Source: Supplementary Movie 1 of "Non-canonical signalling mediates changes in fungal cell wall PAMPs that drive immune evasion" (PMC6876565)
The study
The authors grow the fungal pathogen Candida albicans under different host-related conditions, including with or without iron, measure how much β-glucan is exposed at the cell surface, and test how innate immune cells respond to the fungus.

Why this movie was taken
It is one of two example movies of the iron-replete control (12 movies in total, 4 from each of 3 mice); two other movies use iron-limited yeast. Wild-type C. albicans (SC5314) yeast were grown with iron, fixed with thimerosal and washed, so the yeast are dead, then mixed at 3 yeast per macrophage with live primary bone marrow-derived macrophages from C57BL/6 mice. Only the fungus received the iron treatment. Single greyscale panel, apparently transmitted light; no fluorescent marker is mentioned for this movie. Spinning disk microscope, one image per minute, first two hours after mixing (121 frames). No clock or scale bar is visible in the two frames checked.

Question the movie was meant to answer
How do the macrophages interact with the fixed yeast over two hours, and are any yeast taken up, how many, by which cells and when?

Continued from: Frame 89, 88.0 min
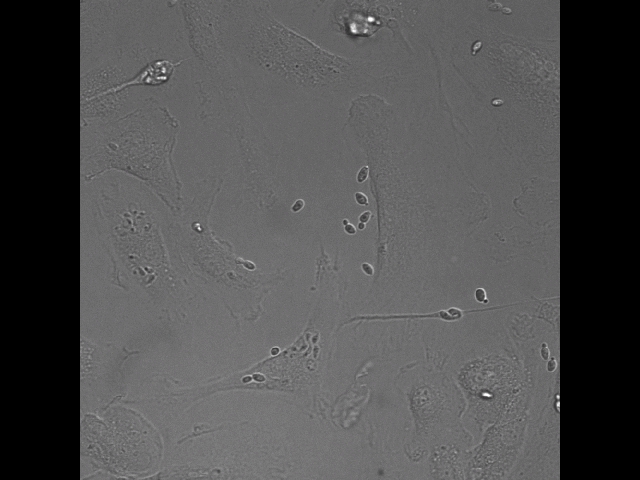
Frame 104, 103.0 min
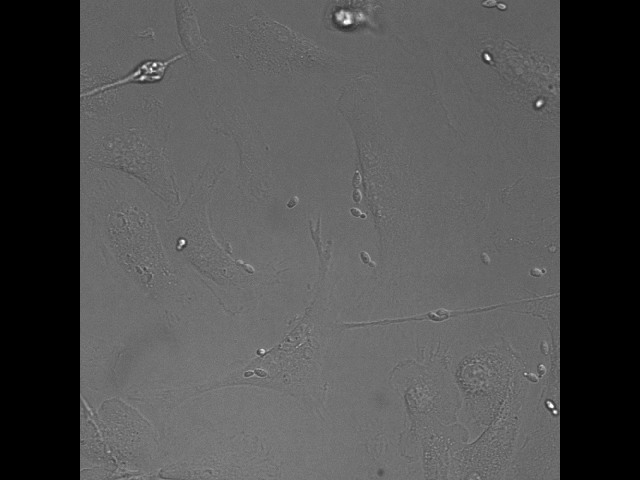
The macrophages are testing yeast more than swallowing them, and one surface capture has failed. On the granular macrophage below the tail, the bright yeast keeps turning from 90 min, reaches the border at 100 min and is gone from the cell body a minute later, when one more yeast lies in the small group beside it. Release fits weak binding and supports surface capture rather than engulfment.

The rounded cell at the upper macrophage's place stays a refractile ball for most of this interval. From about 99 min a thick, blurred arm swings out from it, pointing to a different side in successive frames and reaching the central macrophage at 102 min. Membrane held above the focal plane and moving this freely is poorly anchored, so the cell is probably losing its substrate, stressed or dying, though nothing here reports viability.

A single yeast leaves the lower tip of the concave-edged cell, drifts just past the tail's bulge at 98 min and moves away uncaptured. The bulge still holds its pair. The large macrophage at the upper right gains a yeast that travels over its body, bright, so probably on top.

The lower-left macrophage keeps its cargo and extends a narrowing, forked process toward other yeast. The tailed, cargo-filled macrophage thickens its fine strand into a second arm, probably by renewed cytoskeletal growth.

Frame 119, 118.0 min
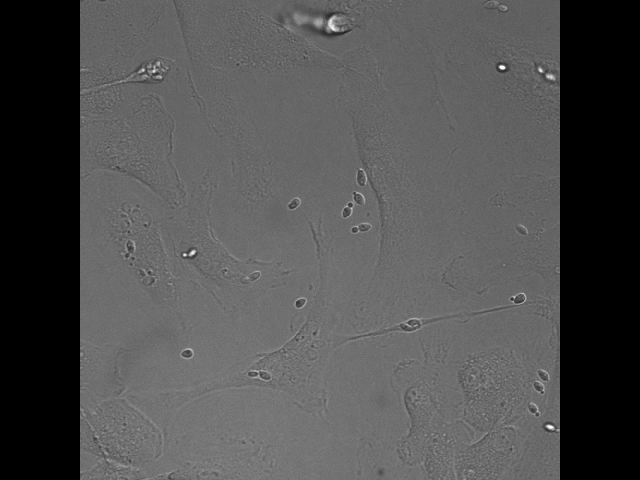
The large oval macrophage makes a late, quick capture, so feeding has not simply run out. A budded yeast drifts to its border at 108 to 110 min, is smothered in crumpled membrane at 111 min and lies within the outline from 112 min, keeping its orientation. Folds followed by steady position make cup closure likely, within about two minutes as in the first captures.

Its spindle-shaped neighbour may be enclosing its lower pair at last: the yeast look pale at 118 min, with ruffled lamella around and beyond them. Its upper budded yeast now lies over the body, still bright and turning, so probably on top.

The lower-left macrophage keeps its pair, but the yeast on its margin probably comes loose after 113 min, supporting weak surface binding. The concave-edged cell's neighbours still reshuffle outside.

The tail's bulge carries its pair toward the tip, about two yeast lengths from 108 to 118 min after a much slower drift. The cargo-filled macrophage loses its second arm between 113 and 116 min, probably through failed adhesion and actomyosin recoil. The rounded cell at the upper macrophage's place grows a longer flexible arm that swings from side to side and touches the central macrophage, so it remains poorly anchored.

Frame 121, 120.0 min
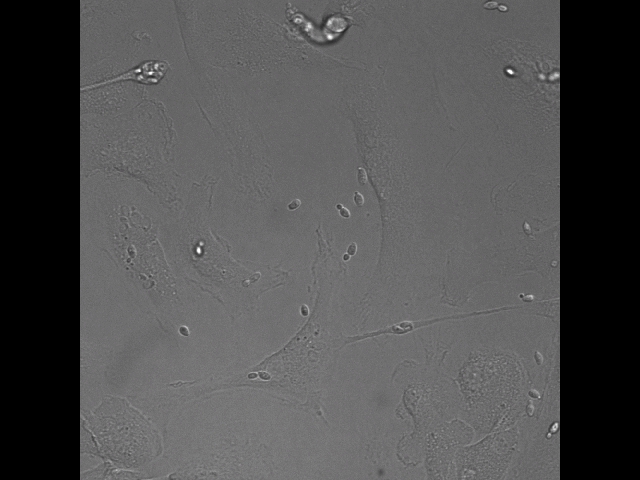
The macrophages end the two hours still searching and holding earlier prey, with no clear new uptake in the last two minutes. A very thin ruffled lamella near the tail shaft changes within these frames, fitting continued actin-driven protrusion.

The spindle-shaped macrophage's upper budded yeast swings about a quarter turn over the body, so it is still loosely bound on top. Its lower pair keeps its direction, unlike its earlier pivoting, but brightens at 119 min as free yeast fade with focus, so I should soften my reading of enclosure to firm binding. The large oval macrophage's late capture holds its position and stays dull, supporting uptake, as does the lower-left macrophage's fixed pair. The tail's bulge carries its pair further toward the tip. The rounded cell at the upper macrophage's place bends its thick arm over the central macrophage, still without visible spreading.

A free yeast drifts to the lower-left macrophage's upper edge, while another pair moves away from the concave-edged cell. Contact is still passive, and iron-replete yeast were probably taken up quickly but selectively, mostly in the first hour.

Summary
Live macrophages provide all the capture here. The fixed yeast settle, drift and pivot passively. Spread macrophages search with thin lamellae and processes, and firm contact can trigger actin-rich membrane folds, probably phagocytic cups. Uptake starts early: one macrophage probably holds about five yeast by 4 min, and others wrap clusters between 6 and 10 min, with folding and closure taking about one to three minutes. The elongated cell first tethers a pair for about 12 minutes, then engulfs it and a second pair (12–16 min). Cells then handle cargo. The upper macrophage draws bound yeast along its process and strand toward its body (9–51 min), and the lower-left macrophage gathers yeast into a packed load (21–45 min), later taking over a pair first bound by the long tail (60–68 min). Capture is selective: the spindle-shaped macrophage swallows one yeast (41–44 min) but holds others, pivoting, from about 24 and 28 min without clear engulfment. Later uptake is sparser, with probable events at 60 min (lower-left cell), 70 min (concave-edged cell) and 111 min (the elongated, later oval, cell). The rounded macrophage flattens, rounds again and respreads by about 65–75 min without visible division. At the cargo-laden upper macrophage's place, a refractile ball stands from 79 min and later swings a loose arm.

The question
This movie answers partly. Macrophages contact yeast throughout, and at least eight cells probably engulf some, mostly in the first hour. The best evidence is folds or a ring followed by dull yeast inside the outline: first cell (1–4 min), elongated cell (6–7, 12–16 and 111–112 min), central cell (9–10 and 24–28 min), spindle-shaped cell (41–44 min) and lower-left cell (60–61 min). Several cells hold about five to ten yeast, and the spindle-shaped and concave-edged cells one each; roughly 40–50 in total is only an estimate. In other work, macrophages engulfed killed *C. albicans* in about 4 to 7 minutes on average after contact [PMC3305454], so the quick events here are expected and the pairs left outside for over an hour are the exception. Overlap, shifting focus, drift and cells crossing the field edge prevent an exact count, and no label proves internalisation. One iron-replete movie alone shows no iron effect.

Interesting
1. The spindle-shaped macrophage tethers yeast that keep pivoting, its lower pair through about half a turn in four minutes (52–56 min), although the same tip swallowed another yeast at 41–44 min. Few engaged receptors or little exposed ligand at the contact could stall cup formation. In related work, macrophages bound most often where β-glucan was exposed, at bud scars and septal junctions [PMC9765427]. Confidence is high for pivoting, low for cause. Image actin with β-glucan and mannan probes, and block Dectin-1.

2. The long tail's bulge carries a yeast pair toward the tip, slowly from about 70 min and several times faster after 108 min (nearly three yeast lengths in 12 min), opposite to the inward hauling elsewhere. This could be outward microtubule transport or a pair moving with surface membrane. Confidence is good for movement, moderate for enclosure. Label membrane and microtubules, add an outside-only yeast stain, and inhibit kinesin or depolymerise microtubules.

3. The elongated macrophage contains several round vacuoles. The one at 16 min follows a ruffle by a minute or two, which favours a macropinosome; those prominent beside yeast at 120 min could instead be swollen, maturing phagosomes. Confidence is good for vacuoles, low for identity. Use fluid-phase dextran, LAMP1 and pH-sensitive yeast labels, with a yeast-free control.

